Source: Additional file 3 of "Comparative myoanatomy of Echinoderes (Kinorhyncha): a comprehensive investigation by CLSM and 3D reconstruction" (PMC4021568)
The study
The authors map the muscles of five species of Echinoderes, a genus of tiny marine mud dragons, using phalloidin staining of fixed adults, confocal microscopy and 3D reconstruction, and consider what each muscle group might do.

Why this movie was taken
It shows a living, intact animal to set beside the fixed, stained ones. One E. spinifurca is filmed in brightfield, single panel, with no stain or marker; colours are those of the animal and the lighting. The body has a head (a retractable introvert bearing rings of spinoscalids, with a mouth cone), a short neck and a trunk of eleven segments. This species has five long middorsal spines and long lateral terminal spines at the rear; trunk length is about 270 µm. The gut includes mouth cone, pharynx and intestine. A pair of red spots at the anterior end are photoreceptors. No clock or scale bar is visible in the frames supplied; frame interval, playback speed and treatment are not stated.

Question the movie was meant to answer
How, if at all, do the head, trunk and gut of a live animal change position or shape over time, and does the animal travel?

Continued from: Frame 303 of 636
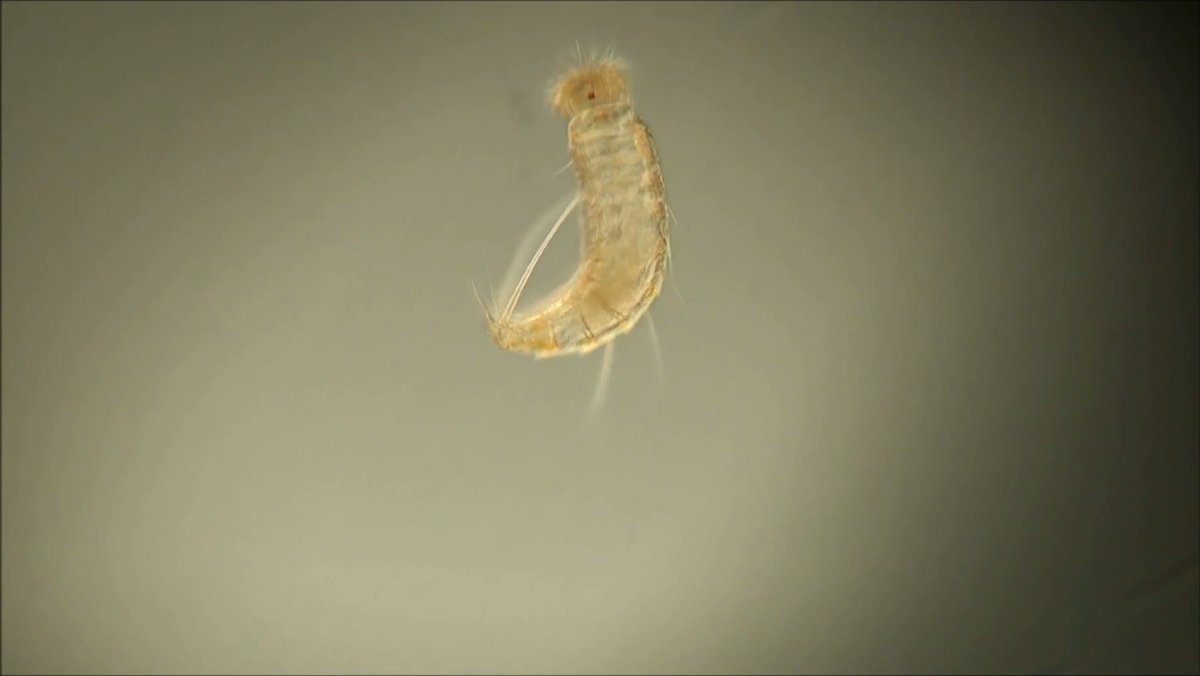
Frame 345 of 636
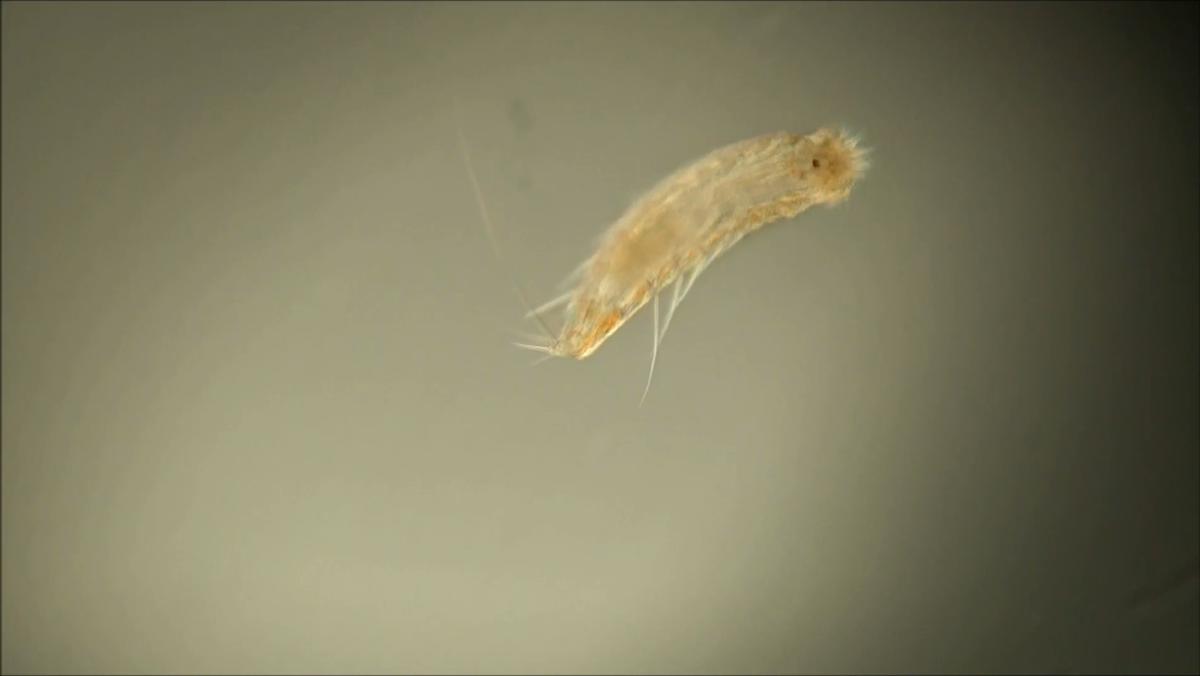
The mud dragon moves its ventral bend forward, then reverses into a dorsal swing with another head cycle. At first the front trunk curls ventrally with the head out while the hind trunk opens quickly, carrying the tail with it. Ventral longitudinal muscles are therefore probably relaxing behind as they shorten in front, which points to regional control along the trunk. This posture is nearly held before the trunk straightens and the spinoscalids disappear; the photoreceptor now lies inside the blunt front end. Re-eversion follows as the front swings rapidly dorsally: the photoreceptor enters the emerging head behind a short fringe of spinoscalids, and the middorsal spines lie along the concave side.

Cross-bands are strong with the head out and bent, and lengthwise streaks appear with it withdrawn. Bending, roll or focus may thus explain both patterns better than retractor stretch.

The intestinal tract keeps its hind position. After its early shift the tail serves as a pivot, so the animal sweeps widely without crawling forward.

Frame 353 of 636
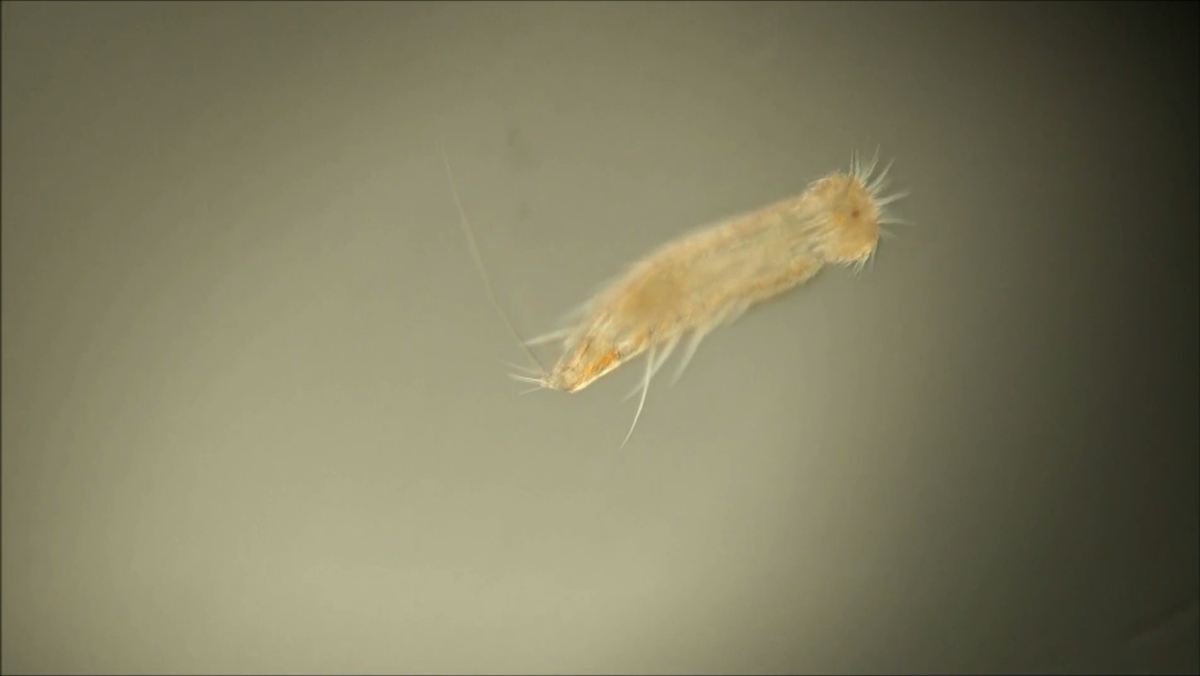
The mud dragon completes the eversion it had just begun and lets its dorsal bend relax toward straight. The head moves fast at first: the photoreceptor shifts from near the trunk's front edge to mid-head, then changes little while the head broadens and the spinoscalids lengthen and splay, widest on the ventral side. Deep head tissue thus again advances before the crown fully opens, the reverse of the withdrawal order. Body-fluid pressure is the likely driver, though no trunk squeezing is measurable. Pale streaks now cross the neck, perhaps stretched retractors, cuticular folds or swept-back scalids.

The trunk's dorsal concavity flattens and the middorsal spines stand farther off the back, probably as dorsal longitudinal muscles relax, with roll possibly adding to it. Eversion therefore continues as the bend eases, further evidence that the two are controlled separately.

The intestinal tract keeps its distance from the tail. The tail's apparent displacement matches that of background specks, so the field probably shifted; the head reaches forward, but the animal does not travel.

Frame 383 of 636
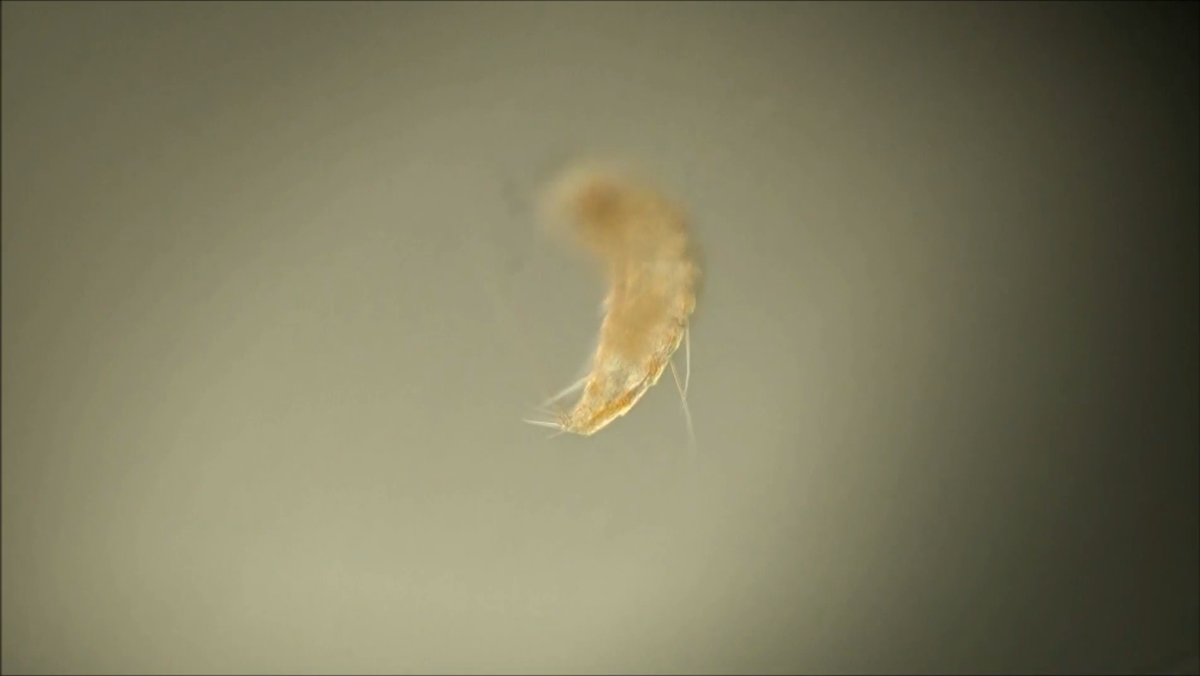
The mud dragon curls ventrally with its head out, then withdraws the head and finishes with a fast ventral swing. The bend starts near the front of the trunk, which turns toward the side opposite the middorsal spines while the hind trunk stays fairly straight. Local shortening of ventral longitudinal muscles probably causes this, again suggesting regional control.

The photoreceptor stays near the front of the splayed head during this first bend. It then drops to the rear of the head while the spinoscalids close into a forward brush, and only a dense stub remains: deep tissue again leads withdrawal. Fine strands run from the neck through the front trunk, separated from the dorsal body wall by a clear gap. That makes surface folds less likely for these strands and strengthens the case for introvert retractors.

The last swing carries the front trunk out of focus, hiding the head's final state. The intestinal tract stays in the hind trunk. Most of the tail's shift matches background drift, so the animal has not travelled.

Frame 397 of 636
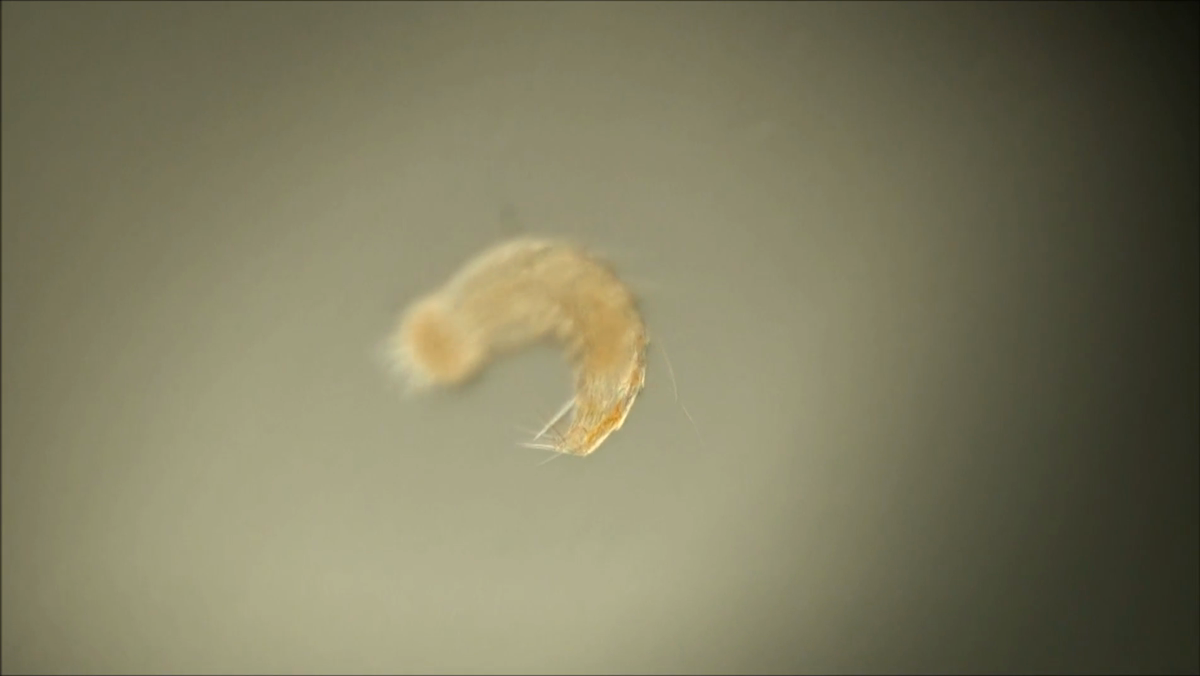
The mud dragon completes its ventral curl with the head probably withdrawn, then pushes the head out while the bend is held. This is the third time this order appears. The front trunk swings fast at first, with a blunt end and no distinct crown, so the head had probably retracted fully by the end of the last stroke. As the swing slows, a pale tuft of spinoscalids emerges and the dense mass moves into a broadening, rounded head. Blur hides the photoreceptor.

Segment edges crowd into a serrated margin on the concave side, as expected if ventral longitudinal muscles shorten there. Keeping those muscles active while retractors relax would allow eversion without unbending; body-fluid pressure remains the likely driver, though no squeezing is measurable.

A paler zone separates the front trunk's darker core from its dorsal wall, so internal tissues probably lie toward the concave side, unless tilt exaggerates this. The intestinal tract bends with the hind segments. The tail's shift matches that of a background speck: no travel.

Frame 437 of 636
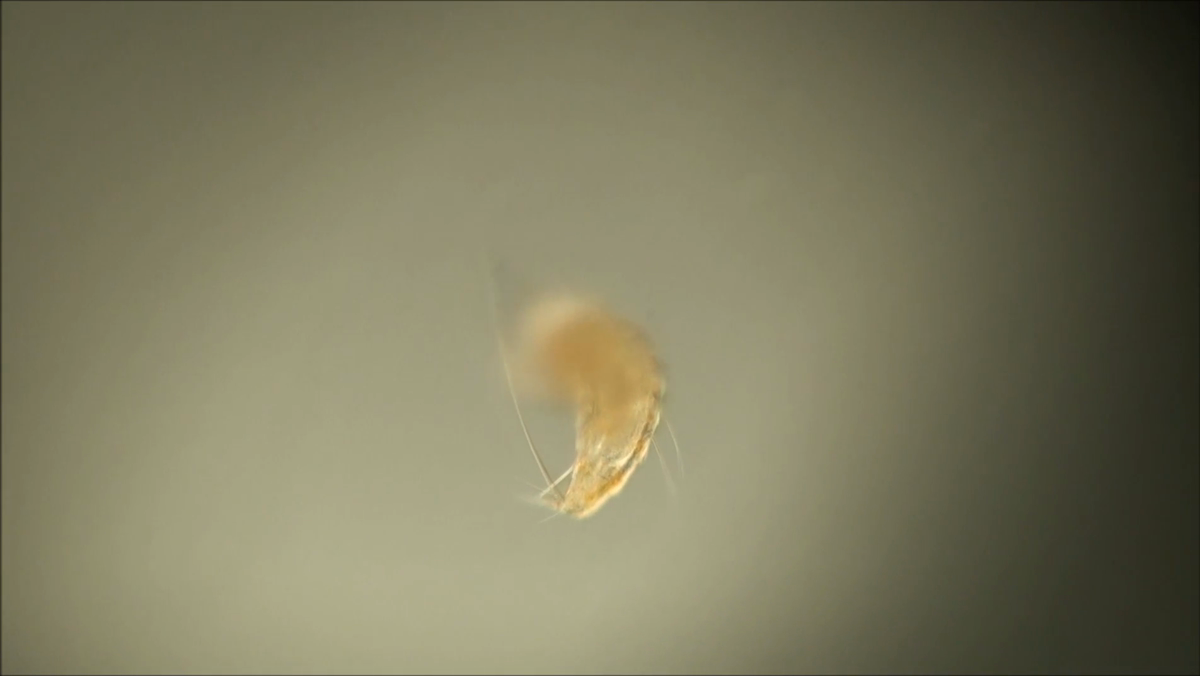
The mud dragon finishes everting its head while curled, opens its trunk with the head out, and then probably withdraws the head as the front trunk bends again. The spinoscalids first splay around a broadening head while the curl barely changes. The trunk then unbends quickly, probably as ventral longitudinal muscles relax and dorsal ones shorten, and a narrow neck separates the head from the trunk.

The head next narrows and tilts on this neck as the scalids sweep forward, then draws back against the trunk, consistent with introvert retractors pulling. The last movement is fastest: the front trunk swings out of focus, leaving a dense, foreshortened mass without a visible crown, so neither full withdrawal nor the bend's direction is certain.

A long terminal spine bows along the ventral side toward the neck, then straightens as the head retreats, suggesting a flexible spine springing free of contact.

The intestinal tract keeps its hind position until blur obscures its front. The tail shifts backward, roughly matching a faint background speck, so drift is likelier than travel.

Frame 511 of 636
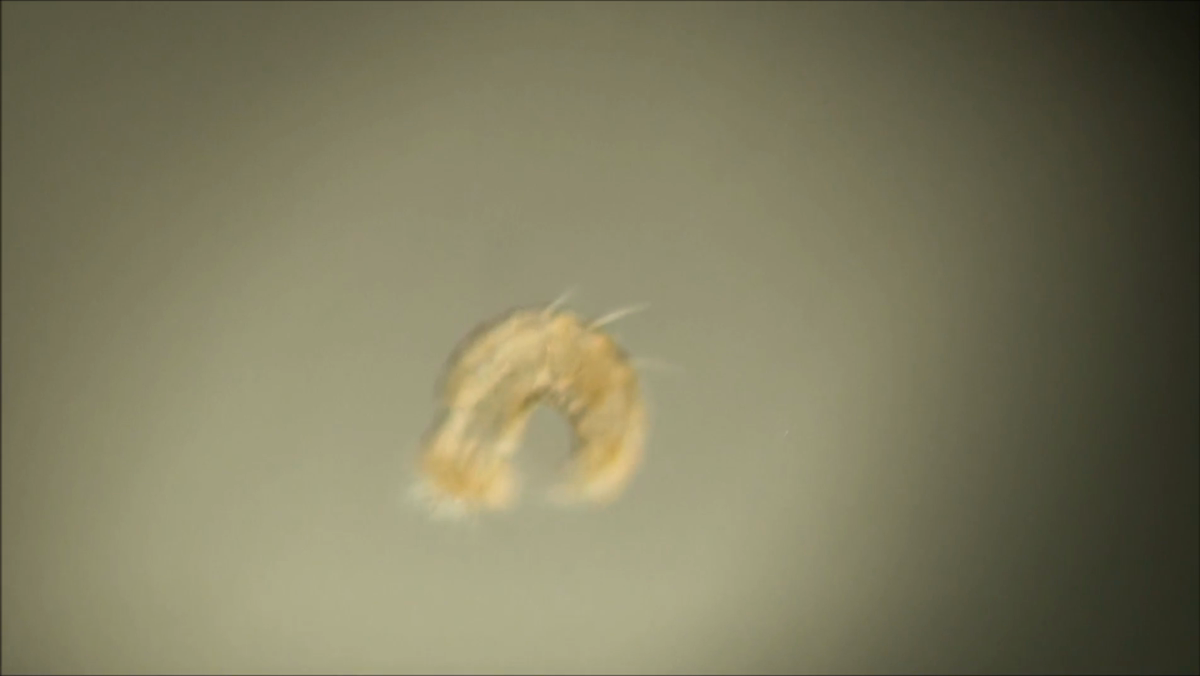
The mud dragon makes another full bending cycle: it curls ventrally, straightens with its head out, then withdraws the head and curls more tightly before pushing it out again. The front trunk first bends away from the middorsal spines, so the bend left uncertain in my last note was probably ventral. A pale tip then lengthens at the blurred front end, probably the crown re-emerging. Unbending follows quickly, carrying a visibly splayed head outward, probably as ventral longitudinal muscles relax and dorsal ones shorten.

The trunk then curls ventrally and the head goes in during the swing. The crown closes to a short tuft, and for a moment in sharp focus both photoreceptors lie well back inside the front trunk; then the crown is gone and the end is blunt and dense. Withdrawal is therefore deep and finishes before the curl closes into a horseshoe. With the horseshoe held, the head is pushed out and spreads its spinoscalids, the same evert-while-curled order as before. Seeing both photoreceptors at once means the animal had rolled from side view, so roll adds to these bends.

Pale strands again run from neck into front trunk with the head extended, compatible with stretched retractors. Clear cross-bands also appear in the straightened hind trunk, so crowding during bending cannot explain them all.

The intestinal tract cannot be followed reliably. The tail stays near its starting position: no sustained travel.

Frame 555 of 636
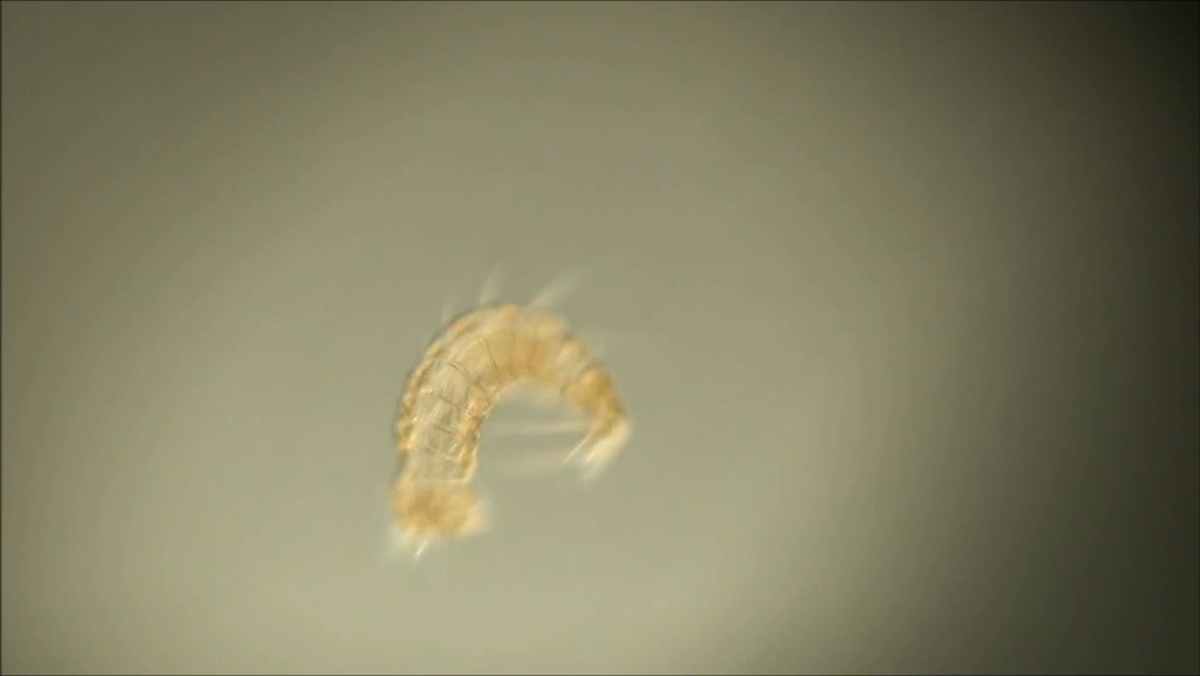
The mud dragon opens its horseshoe curl with the head held out, snaps the head in, then pushes it out again while its whole body pivots. The curl opens steadily, probably as ventral longitudinal muscles relax and dorsal ones shorten, and the photoreceptor comes clear mid-head as the spinoscalids splay. Withdrawal then leaves only a dense, blunt stub with little change in the bend, so introvert retractors can pull the head in almost independently of trunk bending.

As the crown re-emerges, the front trunk swings ventrally and the tail dorsally. The middorsal spines turn the same way and the overall curve is largely kept, so much of this is body rotation rather than new bending. Its cause is unclear; contact or water movement could contribute.

Lengthwise streaks persist with the head both out and in, so they do not report retractor stretch reliably. The later cross-bands look like surface segment borders entering focus. The intestinal tract stays in the hind trunk until blur hides it, and there is no clear crawling.

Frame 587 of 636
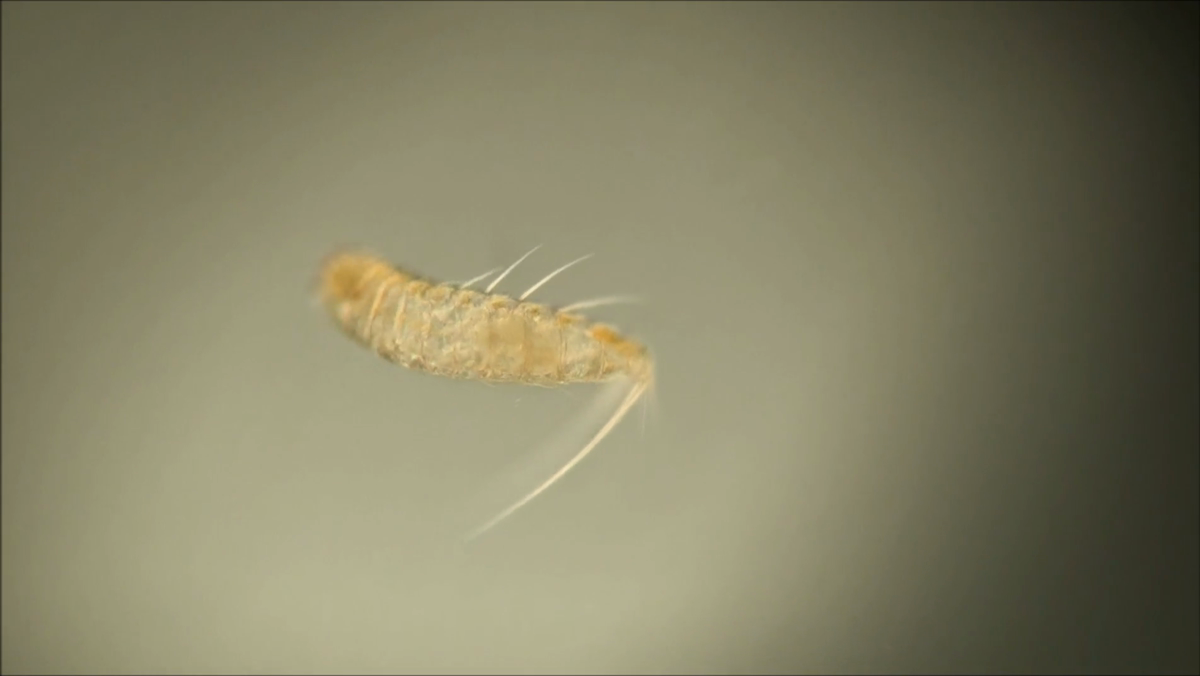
The mud dragon unrolls its horseshoe curl with the head out, then pulls the head in while the trunk keeps swinging dorsally. The ventral bend opens first, the crown stays splayed, and the photoreceptor clears well forward in the exposed head. It then drops to the rear of the narrowing head and toward the trunk's front edge, leaving a blunt, dense end with no crown. Introvert retractors probably do this, again with deep tissue leading.

The dorsal swing is fastest during and after withdrawal. The front trunk ends concave on the side of the middorsal spines, suggesting that dorsal longitudinal muscles shorten there as ventral ones relax.

The terminal spine swings away from the ventral trunk, opposite to the head's sweep, as the tail joints open. Kinorhynch terminal spines have muscles of their own (PMC7018755), so these might contribute.

The intestinal tract, now in focus, keeps its hind segments throughout, so head withdrawal does not visibly displace it. The tail also moves dorsally by about a fifth of a trunk length, and at least the first part of this is real, since a background mark holds still. It moves across the body axis, as expected when a free body unbends or pivots, so it is not head-first travel.

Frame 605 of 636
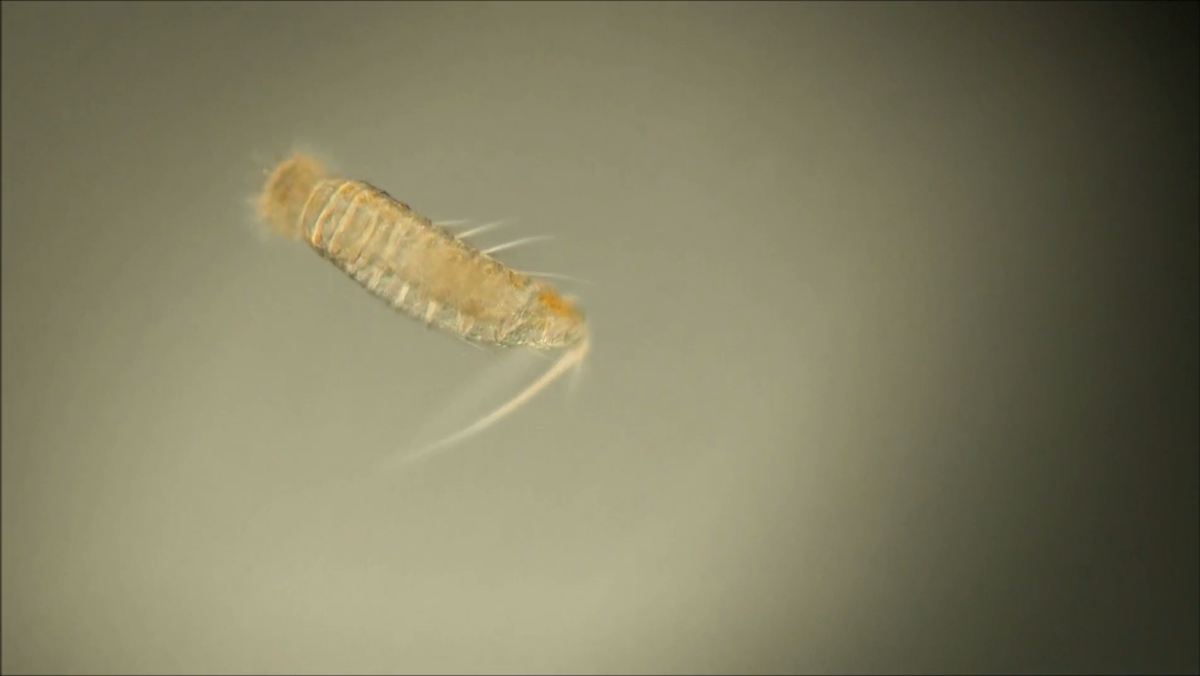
The mud dragon pushes its head out again during another dorsal swing, then holds it out while the trunk straightens. The blunt stub barely changes at first; it then advances quickly beyond the trunk and broadens as a fringe of spinoscalids spreads. The front trunk becomes more concave on the middorsal-spine side, probably through dorsal longitudinal muscles shortening. That bend later eases with the crown still exposed, repeating the separation of head and trunk control. Blur hides the photoreceptor.

The terminal spine first swings out a few degrees while the last segments hold their angle, then turns back with the hind trunk. The first part could involve the spine's own muscles, though tilt or drag in the water could produce so small a change. The middorsal spines look shorter and the front segment borders sharper, suggesting roll or tilt.

The intestinal tract stays in its hind segments. This time the tail follows the head forward by roughly a fifth of a trunk length, mostly during eversion. That is the clearest headward displacement in recent intervals, but no substrate contact is visible and the background offers no reliable landmark, so drift or field movement could explain it as readily as thrust.

